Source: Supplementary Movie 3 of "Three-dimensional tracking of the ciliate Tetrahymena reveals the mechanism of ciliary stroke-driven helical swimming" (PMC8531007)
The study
The authors track swimming ciliates, mainly Tetrahymena, in three dimensions by following fluorescent beads the cells have eaten, using a microscope that splits the image with a prism to obtain depth. They also look at other ciliates, including two Paramecium species.

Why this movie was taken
It is a comparison view of Paramecium multimicronucleatum, a larger ciliate than Tetrahymena, recorded with a normal optical microscope in only one focal plane, so without depth information. Single greyscale panel; no fluorescent marker or drug treatment is mentioned for it. The field is 668 µm high and 446 µm wide, with black borders at the sides; scale bar 100 µm. It lasts about 5.5 s at actual speed (stated interval 5.5 ms; the file has 330 frames). No clock is printed. The paper does not identify the dark and pale spots in the background.

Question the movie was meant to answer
What path does the cell take and how does its body move along it, and how much of its three-dimensional motion can be judged from a single focal plane?

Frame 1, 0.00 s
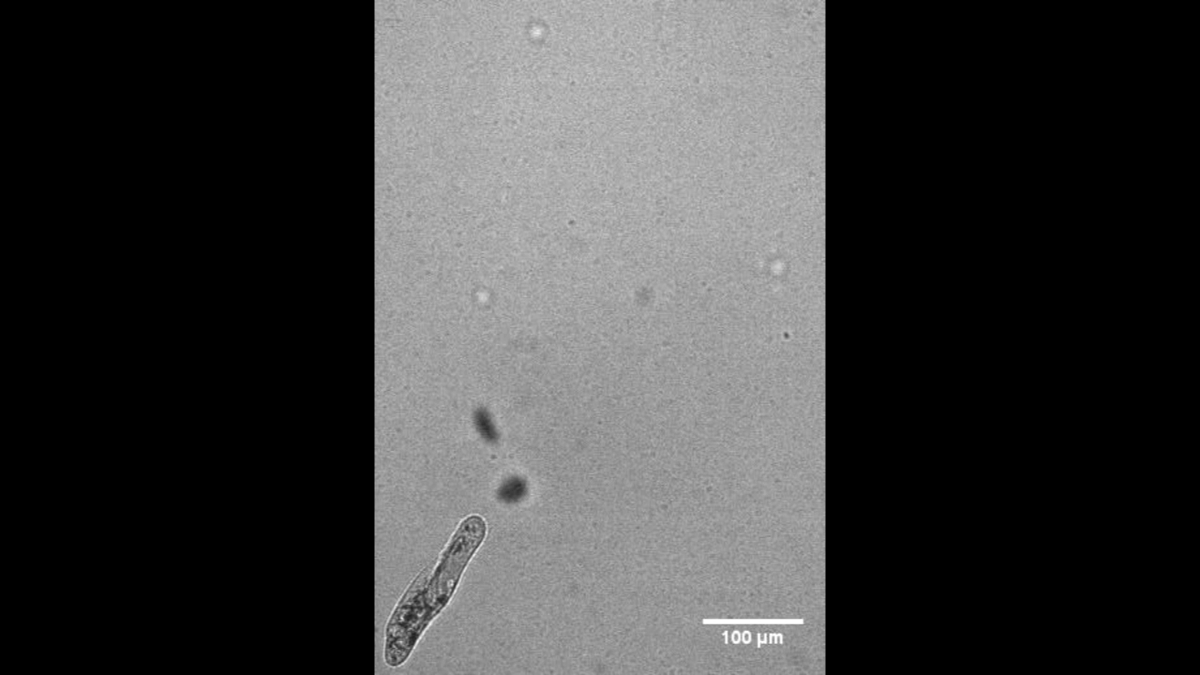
The system is a single *Paramecium multimicronucleatum*, a ciliate that swims by beating thousands of cilia in metachronal waves over its cortex. In Paramecium generally, the power strokes run obliquely toward the rear, so the cell rolls about its long axis as it advances. Combined with its asymmetric body and oral groove, this usually turns the path into a helix. Calcium entry through voltage-gated channels in the ciliary membrane can reverse the beat and make the cell back up. At this scale viscosity dominates, so any movement reflects what the cilia are doing at that moment. The movie asks how much of this motion one focal plane can reveal.

The cell now lies obliquely at the edge of the field, about 170 µm long in projection. Its outline is crisp at both ends, so the body lies roughly within the focal plane. The slimmer, clearer end, probably the anterior, points into open water. The broader half is packed with dark granular inclusions, likely food vacuoles and crystals, and a shallow indentation near mid-body may be the oral groove. Individual cilia are not resolved, and one frame cannot show swimming direction or roll. The two blurred dark bodies ahead are out of focus and unidentified; they could be other cells.

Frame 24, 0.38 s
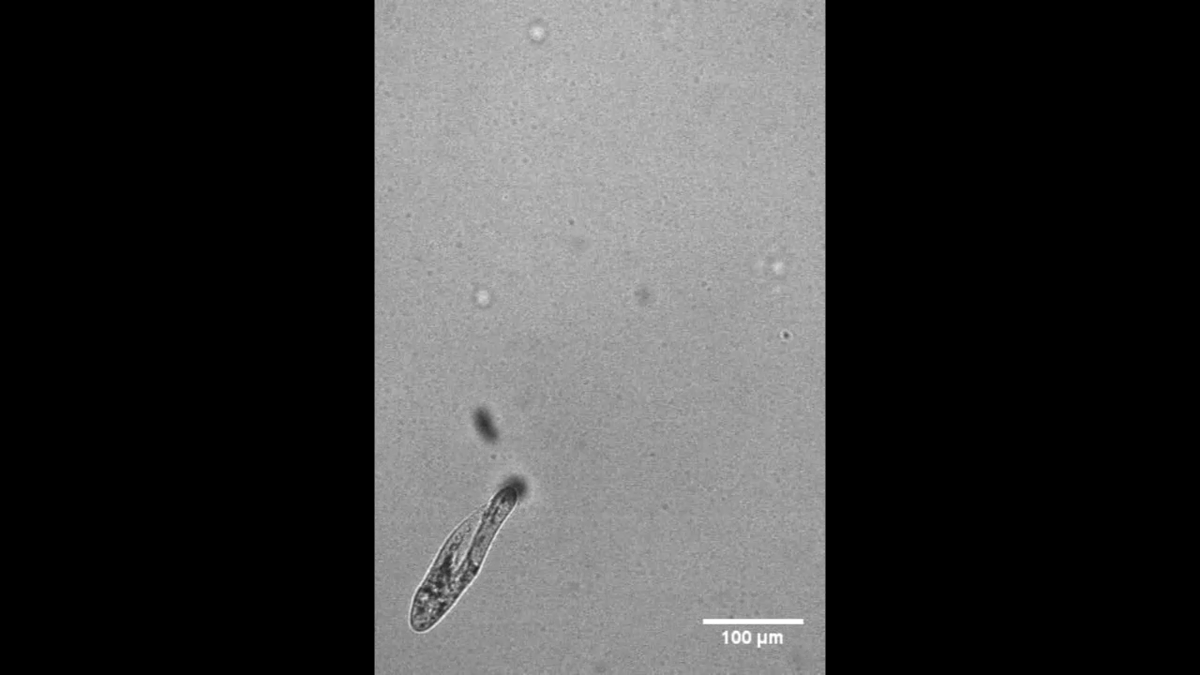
The *Paramecium* is swimming forward while rolling slowly about its long axis, which points to a steady rearward ciliary beat. Both ends advance about 45 µm along the body axis at an even pace, roughly 120 µm/s, slow for a genus that often swims several times faster. The slender end leads, supporting its identification as anterior. As the cell advances, the shallow indentation gives way to a long pale furrow running from near the front to mid-body, probably the oral groove turning into view. Projected length hardly changes, so rotation explains this better than contraction. One plane cannot give the roll's handedness with confidence.

The anterior tip now overlaps one dark body without slowing or backing up, and that body does not shift. They probably lie at different depths, so no avoidance reaction is triggered. Both dark bodies stay fixed, making swimming cells less likely than I suggested.

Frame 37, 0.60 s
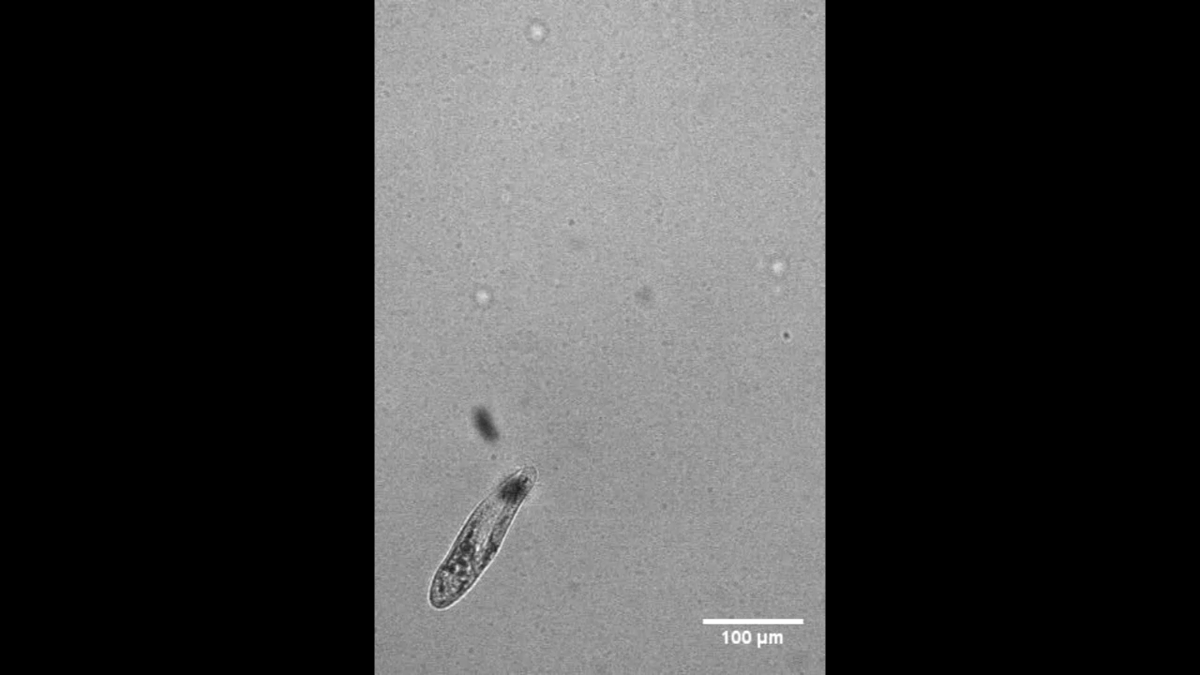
The *Paramecium* keeps its forward beat and continues to roll: both ends advance about 28-30 µm, roughly 130 µm/s, with no pause, reversal or sharp turn. Cilia on the whole cortex are therefore probably still beating toward the rear, with no sign of a calcium-triggered avoidance reaction. The shoulder beside the slender anterior smooths out, the front looks broader, and the pale furrow becomes less distinct while the body stays about 170 µm long. An asymmetric, fairly stiff cell turning its oral side would produce this, though the handedness remains hidden. The heading barely changes, so this segment is too short to show a helix.

The dark patch in the anterior is not a vacuole: it stays fixed while the cell slides past, and it shows through the transparent front. It may even lie on the optics, so passing it without reaction says little about avoidance. The bright border around the cell fades at the tip but persists around the posterior. A transparent edge loses contrast as it nears exact focus, so the head has probably begun to change depth ahead of the rear. The body must then be slightly pitched, but one plane cannot tell whether the head rises or sinks.

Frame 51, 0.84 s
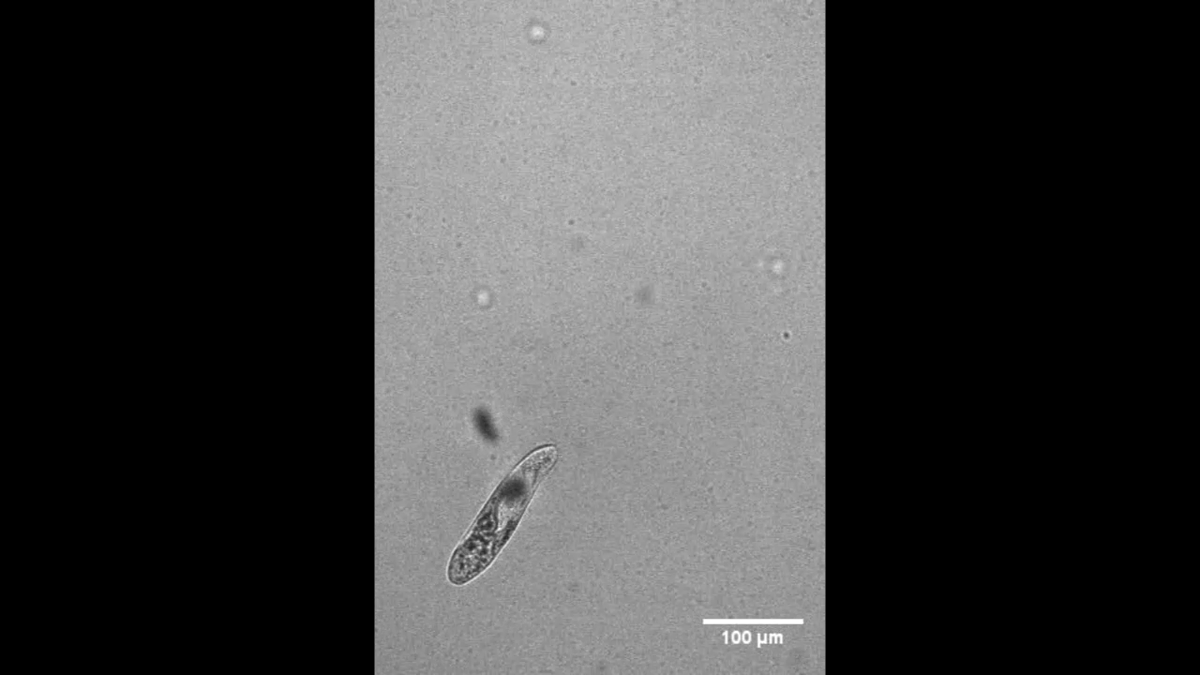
The *Paramecium* keeps its rearward ciliary beat and rolls further. Both ends advance about 31 µm, near 130 µm/s, with no pause or reversal, so there is still no sign of a calcium-triggered backing response. The pale furrow resolves into a sharply bounded pocket at mid-body, probably the oral groove narrowing toward the buccal cavity, where food is taken in. Meanwhile the front takes on a curved, hooked profile and the outline becomes slightly S-shaped. Because projected length stays near 170 µm, a stiff, asymmetric cell showing a new side explains this better than active bending.

The tip's edge fades and then returns with its contrast reversed: its outermost line is now dark with a bright line inside, while the posterior keeps a bright outer border. The fixed background spots do not change, so the focus has not moved. The head has therefore probably passed through the focal plane and lies on the opposite side of it from the rear, which means that the body is pitched and swimming obliquely in depth. Whether it is rising or sinking cannot be told. The body axis turns only a degree or two, so any helix remains unresolved, and roll handedness is still ambiguous.

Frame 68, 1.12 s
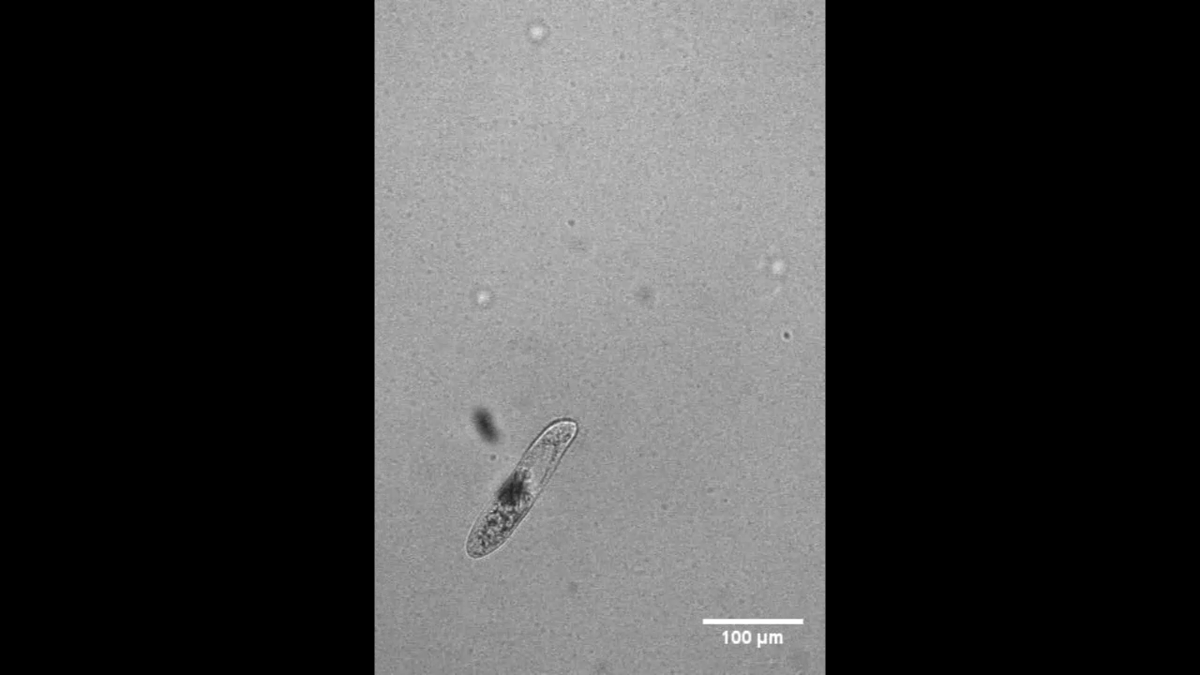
The *Paramecium* keeps swimming forward under what is probably the same rearward ciliary beat. Both ends advance about 31-32 µm in 0.28 s, near 115 µm/s. This is only slightly below the earlier estimate, so it could be measurement error or a small change of tilt rather than weaker beating. There is no pause or backing.

The roll also continues. The hooked front gradually becomes a smoother, more even outline, while a long, narrow pale strip with a distinct margin appears along one side of the anterior, probably the oral groove seen at a new angle. Projected length stays near 173 µm, which again favours a stiff, asymmetric body turning over active bending. The mid-body pocket shrinks and is lost, but it is also carried beneath the fixed dark patch, so its disappearance is weak evidence for roll.

The cell travels almost exactly along its own axis, with the heading changing by about a degree. Depth is where it moves: the reversed edge contrast that began at the tip now covers the front half, and the rear's bright border is weakening. The cell is therefore probably sliding through the focal plane head first. This fits part of a helix directed in depth, though a straight, inclined path would look the same.

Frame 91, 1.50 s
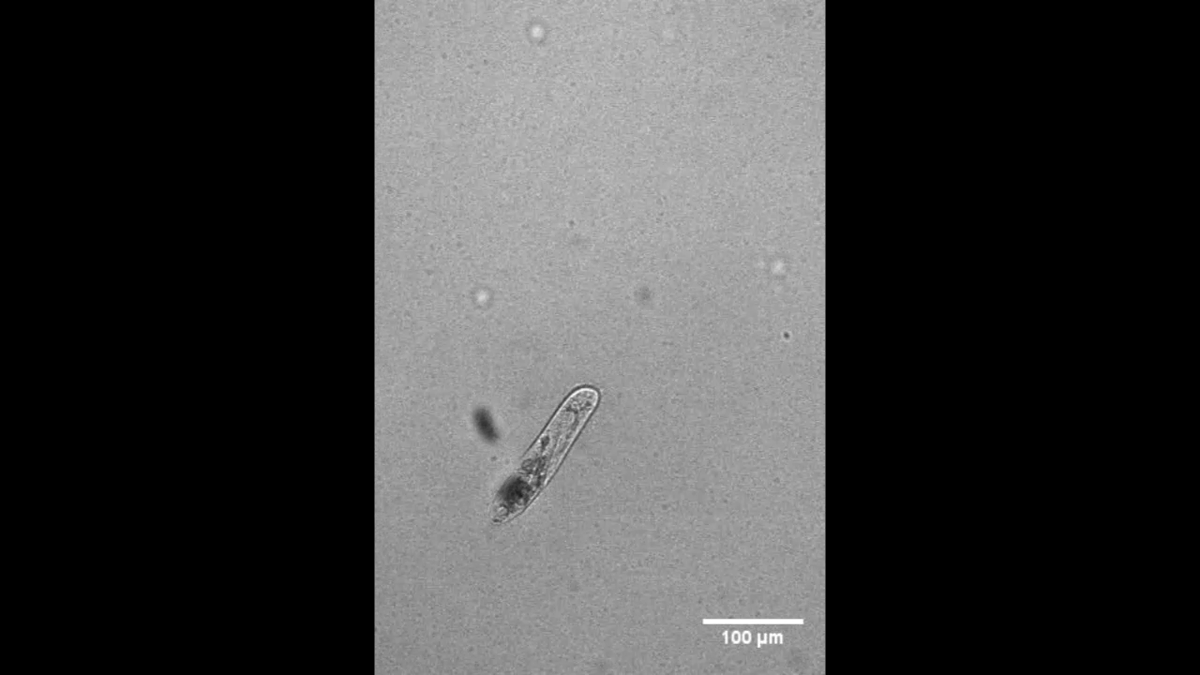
The *Paramecium* keeps swimming forward, but a little more slowly. Both ends advance about 41 µm in 0.38 s, near 108 µm/s, after about 130 and then 115, with no pause or backing. Projected length stays near 171 µm, so the change of tilt I suggested earlier is unlikely to explain this: tilt alone would need over 30° and would shorten the image visibly. A slightly weaker or more oblique ciliary beat fits better.

The body goes on rolling. The pale anterior strip, probably the oral groove, shifts from one margin toward the midline and becomes a long, bounded loop, while the blunt posterior takes on a slimmer, tapered profile. A dark inclusion ahead of the fixed patch keeps a nearly constant distance from the tip, about 71-73 µm, so it is carried with the cell, with no streaming along the axis detectable over this short time.

The edge contrast now reverses along the rear too, about 0.8 s after it began at the tip, though weakly at the tail. Probably almost the whole cell has moved from one side of the focal plane to the other, head first. In-plane heading barely changes, so helix and roll handedness stay unresolved.

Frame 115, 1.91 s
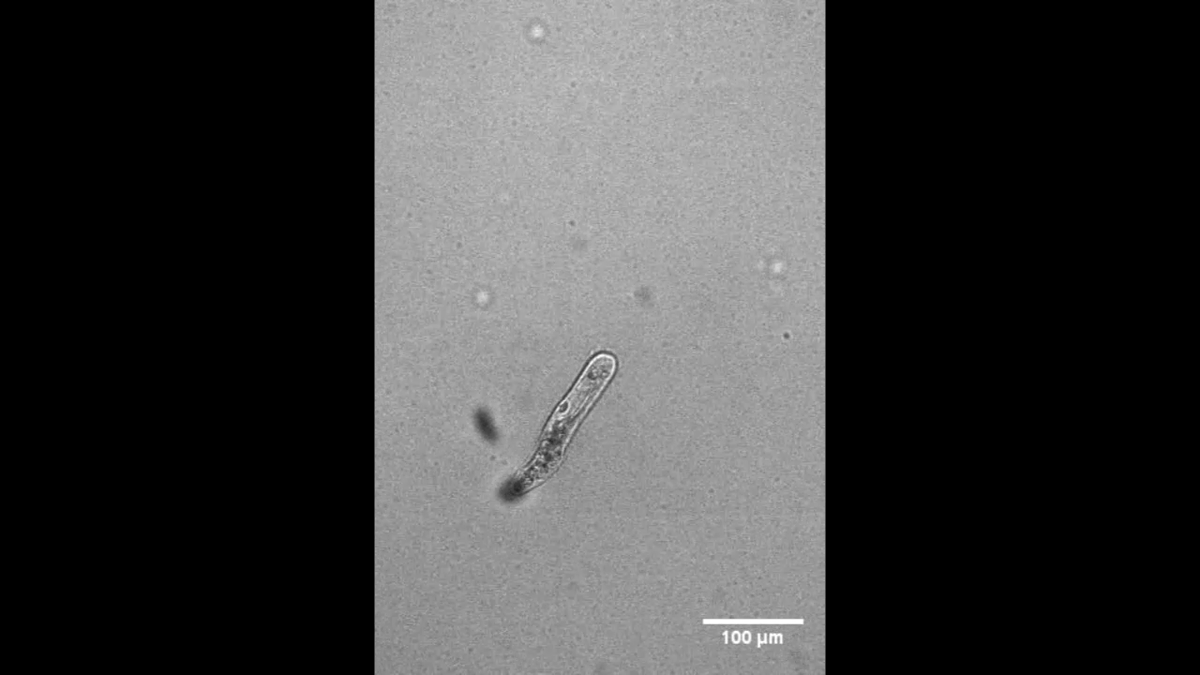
The *Paramecium* keeps swimming forward without pausing or backing, but more slowly. Its anterior tip advances about 38 µm in 0.41 s, near 93 µm/s, continuing the decline from about 130. The advance is even, so the cilia probably still beat rearward, driving a little less forward motion; a growing depth component could add to the effect.

The body also rolls to a new face. Its straight outline becomes S-shaped, with one flank hollowed behind mid-body and the other bulging. The dark inclusion, still about 72 µm behind the tip, reaches the margin and appears as a ring-edged vesicle. A vesicle at the same distance lay near the opposite margin at 0.00 s and over the midline at about 0.9 s. If it is the same one, the cell has made roughly half a turn in 2 s, so a full roll takes about 4-5 s. It looked bright at first and darker now, but the cell's edge contrast has reversed in the same way, so this reflects focus rather than filling. It could be a food or contractile vacuole.

The tip now travels perhaps 10° off the body axis, a possible first hint of helical swimming. The tail lies under the fixed patch, so length and rear speed are uncertain.

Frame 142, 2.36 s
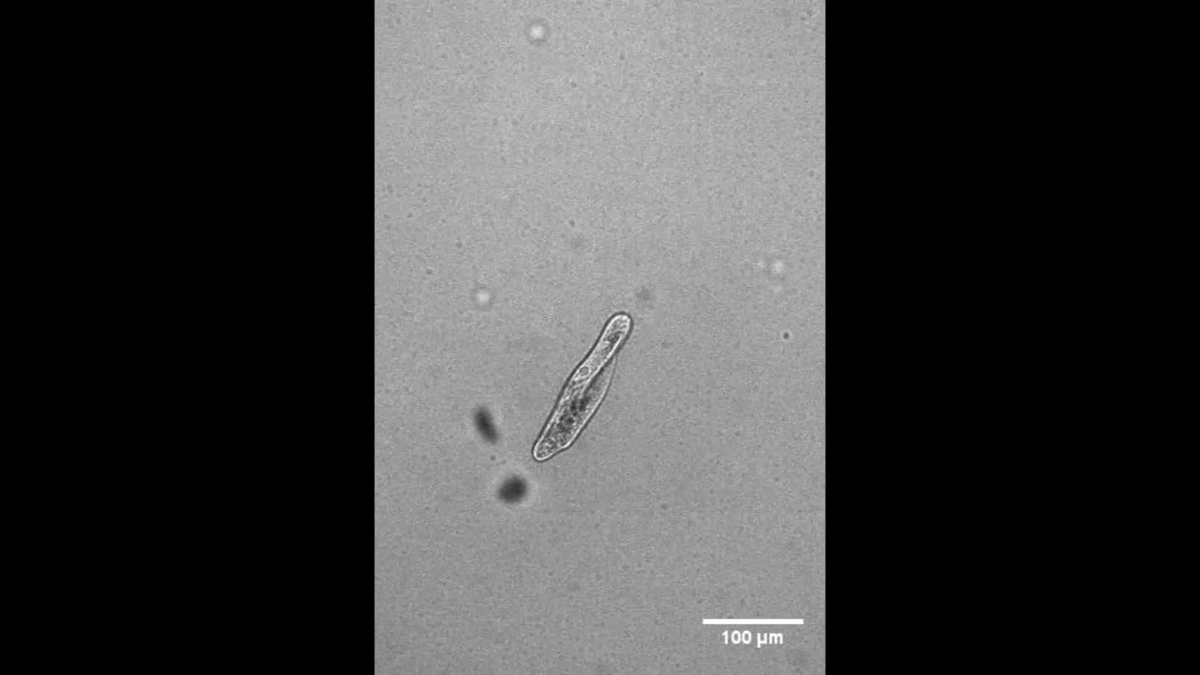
The *Paramecium* keeps swimming forward on a probably steady rearward beat. Its tip advances about 41 µm in 0.45 s, near 92 µm/s, so the slowdown has levelled off without a pause or reversal. The tail has cleared the fixed patch, and projected length is again near 170 µm, giving no sign of contraction or strong tilt.

The roll continues. The S-shape fades as a thin-edged fold widens along one flank behind the narrow anterior, probably a lip of the oral groove coming into profile. The pale-centred vesicle stays about 70 µm behind the tip and moves slightly inward from the opposite margin. That position would suit a dorsal contractile vacuole, but it shows no collapse to confirm one.

The body axis swings about 5°, with the tip moving obliquely to it while the emerging tail follows it more closely. This strengthens the hint of a helical wobble, though less than a full cycle is visible and its depth component remains hidden.

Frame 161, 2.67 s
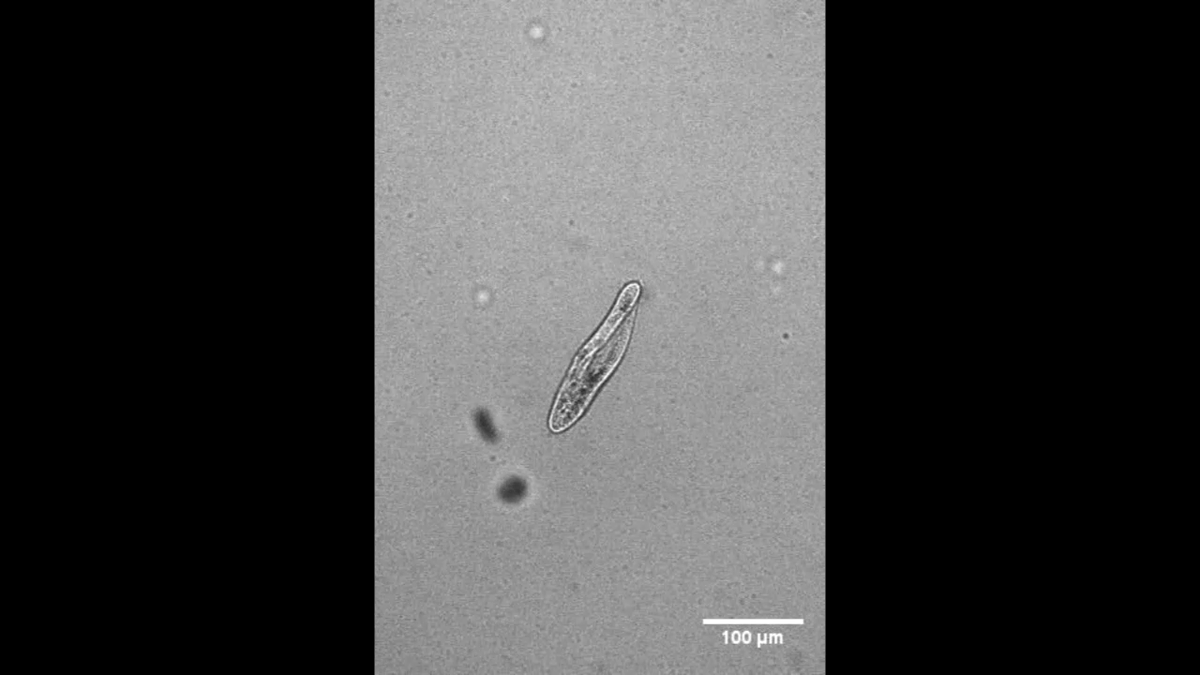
The *Paramecium* keeps swimming forward and has regained a little speed. Both ends advance about 32-33 µm in 0.31 s, near 105 µm/s after about 92, without a pause or reversal. The earlier decline was therefore not a progressive weakening of the beat. A modest fluctuation in ciliary thrust or a changing depth component could explain both, and one plane cannot separate them.

The roll goes on gradually. The thin-edged fold, probably a lip of the oral groove, widens and now reaches almost to the narrowing anterior tip, while the notch near the tail smooths into a rounded end. The outline is close to the mirror image of the one near 0.38 s, when a similar fold lay along the opposite flank. A transparent body shows mirrored outlines half a turn apart, so half a roll has probably taken about 2.3 s. Projected length stays near 170 µm, so a stiff body turning still fits best. The pale-centred vesicle loses its sharp rim over about 0.2 s. Rolling out of focus explains this well; a contractile vacuole emptying is possible, but no clear shrinkage is seen.

The axis swings another 2-3° the same way, as the tip moves about 10° off it and the tail follows along it. This supports a slow helical wobble, still less than a visible cycle.

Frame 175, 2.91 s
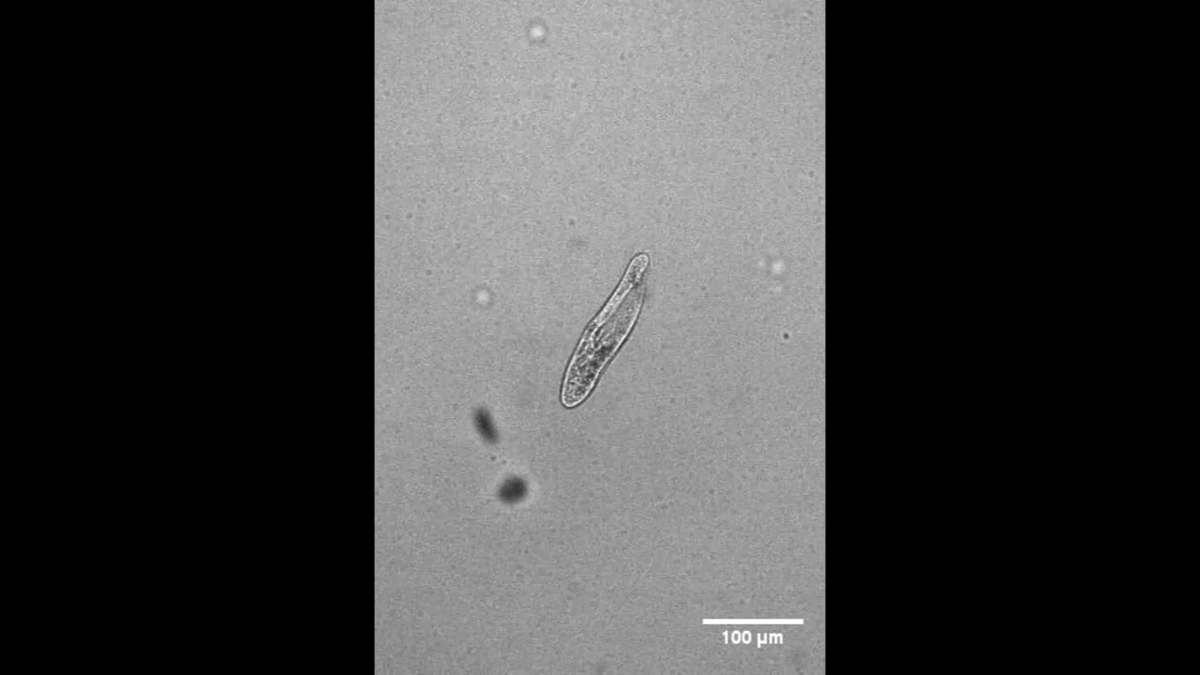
The *Paramecium* is swimming forward faster again. Both ends advance about 29-30 µm in 0.24 s, near 120 µm/s after about 105, so the cell has recovered most of its early speed without a pause or reversal. A slow cycle in ciliary thrust or in hidden depth motion could cause this dip and recovery.

The slow roll continues: the thin-edged fold, probably an oral groove lip, swings farther over the body beside a narrow, neck-like anterior, and its front edge grows faint where it approaches the tip. The tip's rim, dark-edged since about 1 s, also loses contrast after about 2.83 s while the posterior stays dark-edged. A transparent edge fades like this on nearing exact focus, so the head is probably moving back toward the focal plane ahead of the rear. Projected length stays near 170 µm, but this hardly excludes a small pitch: a 10 µm rise or fall of the tip would shorten it by under 1 µm.

The axis swings another 3° the same way, with the tip travelling roughly 10° off it and the tail nearly along it. Yaw together with returning depth fits part of a helical turn better than a gently curving planar path.

